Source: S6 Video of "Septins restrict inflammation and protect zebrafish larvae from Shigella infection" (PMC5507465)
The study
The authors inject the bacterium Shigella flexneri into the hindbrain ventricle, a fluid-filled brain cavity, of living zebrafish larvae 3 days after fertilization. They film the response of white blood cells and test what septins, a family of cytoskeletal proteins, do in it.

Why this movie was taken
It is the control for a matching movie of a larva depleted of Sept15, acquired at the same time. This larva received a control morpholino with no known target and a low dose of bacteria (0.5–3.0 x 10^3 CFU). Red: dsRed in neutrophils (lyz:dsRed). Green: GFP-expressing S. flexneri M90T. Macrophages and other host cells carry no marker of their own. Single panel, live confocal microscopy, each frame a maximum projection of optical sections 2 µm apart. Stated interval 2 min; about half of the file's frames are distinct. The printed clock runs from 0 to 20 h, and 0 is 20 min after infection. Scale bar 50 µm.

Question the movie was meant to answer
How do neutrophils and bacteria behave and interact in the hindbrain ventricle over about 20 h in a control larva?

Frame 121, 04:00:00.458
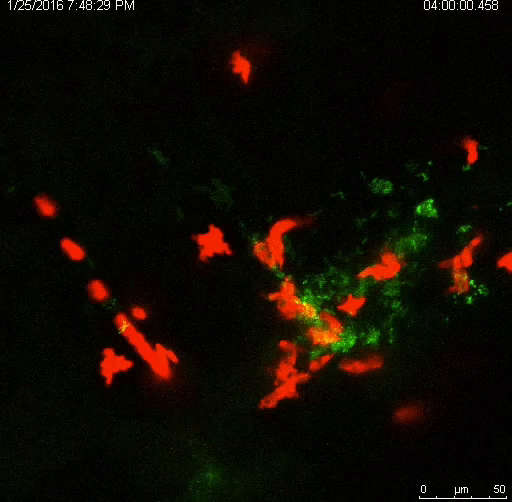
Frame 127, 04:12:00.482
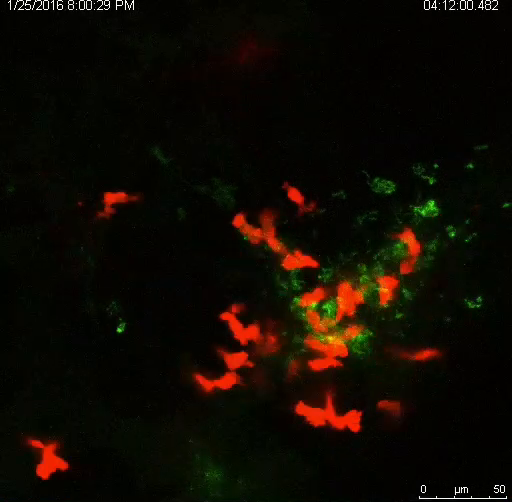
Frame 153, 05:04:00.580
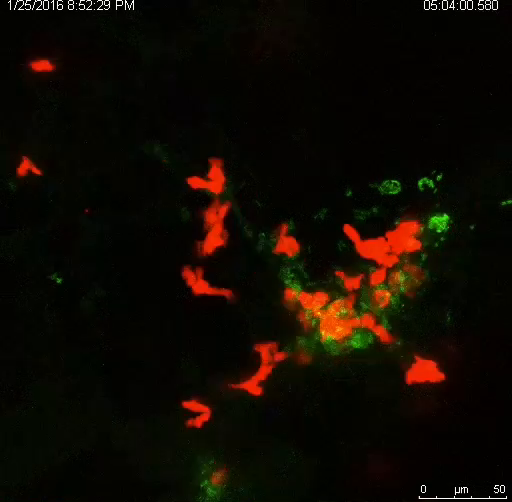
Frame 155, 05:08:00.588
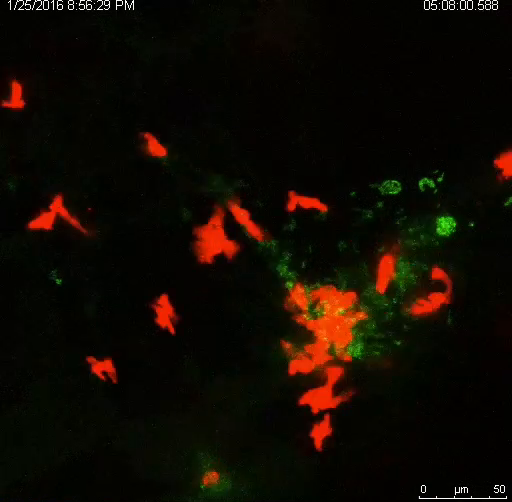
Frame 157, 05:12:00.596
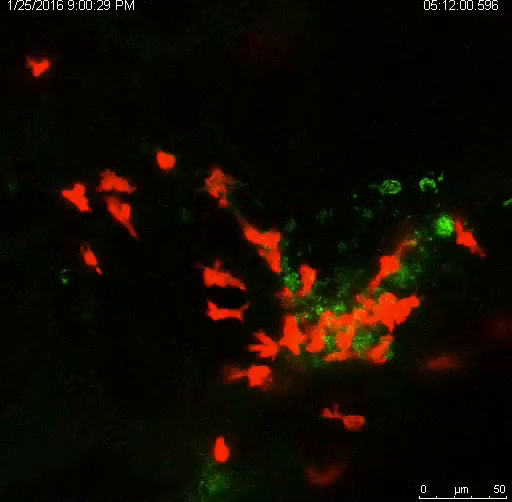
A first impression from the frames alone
Fast neutrophils seem to slow at the same stretch of the same route. Seen: at 4:00 and 5:24 separate blunt bodies on the straight route merge into a smooth or scalloped rod over about the same stretch. At 6:16 a rod of about 70 µm covers that stretch too, and at 12:20 the spaced bodies lie closer together near it. More bodies lie on the path at 14:16. Established: one moving cell caught in successive optical sections leaves repeated copies, and their spacing depends on its speed. Inference: the merging marks a place where cells slow down, such as a narrowing, a branch, or rolling on the vessel wall before exit. The artefact could therefore serve as an accidental speed map.

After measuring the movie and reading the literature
Moving neutrophils leave chains; shared slow spot unproven
White blood cells moving along a fixed, vessel-like path are probably caught several times in one image stack, so they look like beads or rods; bead spacing often shrinks towards a bend, but the place shifts between events and a shared slow spot was not shown.

A shared slow spot, the main point of the finding, did not pass its test. Merged runs were no more concentrated along the route than shuffled ones, either in this larva (8 runs, p = 0.28) or in another control larva, S2 (7 runs, p = 0.25). Few runs qualified, so a weak effect is not excluded. The decisive checks, raw sections with timing and a vessel reporter, cannot be run on these files.

The beads and rods themselves are real image features. They lie on one curved, vessel-like route. In six frames, 30 of 34 bodies were almost absent from the frames before and after. Most frames have no transient body on the diagonal, while three have four to seven. The best reading is one travelling neutrophil caught in successive optical sections and flattened into one picture. One cell per chain is inferred, and crowded frames may hold several. Chains also occur in S2 and in the Sept15-depleted larva S7, two of four movies opened.

S6 and S7 start 51 s apart in a 4 min cycle. If the stamps mark stack starts, the cell in frame 407 averaged at least 3.8 µm/s, too fast for usual crawling. Travel inside a vessel is therefore likely, but no vessel is marked. Aortic blood cells in zebrafish embryos peak near 2,500 µm/s, so these may be slow passages; faster cells would leave few copies and be missed.

Does speed fall towards the bend? As a trend, perhaps. Spacing tends to fall in 9 of 11 hand-chosen events (exploratory p = 0.017), but one of the nine has only two spacings and three are weak. A lasting fall to about 7-12 µm occurs in 3 of 11 (121, 387, 415). Three events narrow and widen again, 407 stays beaded, and 427 and 451 run the other way. Narrowing starts near 145-175 px in four events and near 260-300 px in two. At one place spacing differs sevenfold between events. Peaks in smooth rods may not be separate copies. Direction is unknown, so slowing cannot be told from speeding up, and depth or tilt may contribute. Narrowing, branching and rolling are untested.

The passages and legends read do not discuss chains, though Fig 2E, made from this movie, shows merged bodies without comment. Reading cell speed from scan timing is established in zebrafish. What is left is an accidental, uncalibrated version of that method, worth checking only if raw stacks exist.

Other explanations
1. A train of several neutrophils: against it, clumping in isolated frames, similar bodies and rods one cell wide; not excluded in crowded frames 367-371, 381, 427 and 429 (about 10% as the general explanation). Raw sections would decide; not available.
2. Depth or tilt: dim stretches in 183, 203, 367 and 381 show that depth matters. Lost copies widen gaps and a steep tilt shortens projected spacing; neither can be measured in a projection. The spread at one place (5.8-41.4 µm) argues against tilt as the whole cause; about 20% as a main contributor.
3. Differences between cells, or heartbeat phase, with no special place: fits the spread, 427, 451 and the failed position tests (about 45% as the main source of variation).
4. Rolling, a narrowing or a branch: untested; no vessel, endothelial or single-plane data.
5. Tissue crawling on a track: unlikely if the 51 s limit holds, since 2.4-3.8 µm/s or more exceeds usual crawling of about 0.1-0.3 µm/s (established knowledge).

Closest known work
Nearest: PMC1955438 (opened, passages), laser-scanning velocimetry in zebrafish, which uses confocal line scans along a vessel to read blood-cell speed, acceleration and deceleration (aortic peak about 0.246 cm/s). Same: motion during scanning encodes speed. Left as new: only its accidental form, neutrophil copies in z-projections near a hindbrain infection, without known timing. PMC6610068 (opened, passages): scan speed and direction distort apparent red-cell size and velocity. PMC4992281 (opened, passages): zebrafish hindbrain infection with a vessel reporter; no neutrophil speed map found in those passages. Searches for rolling gave mostly mouse, human or in-vitro work, read as openings only. Slowing and rolling before vessel exit is established knowledge. No paper with this z-projection use was found, in a limited search.

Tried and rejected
A narrow corridor missed sideways-shifted events and was widened. A rod-only detector found 2 rods in S7 and none in S2 or S3, although S2 and S7 show obvious chains. A straight-line chain detector caught frame 407 but missed 121 and 163, and picked up crowded cells in S8, so its negative in S3 is weak. By eye S2 seemed to merge at arc 270-380 px in 301, 509 and 643, but 381, 575 and 625 merge elsewhere, and the position test was negative. Body elongation as a speed measure was dropped: scan distortion should be only about 10% at these spacings (inference).

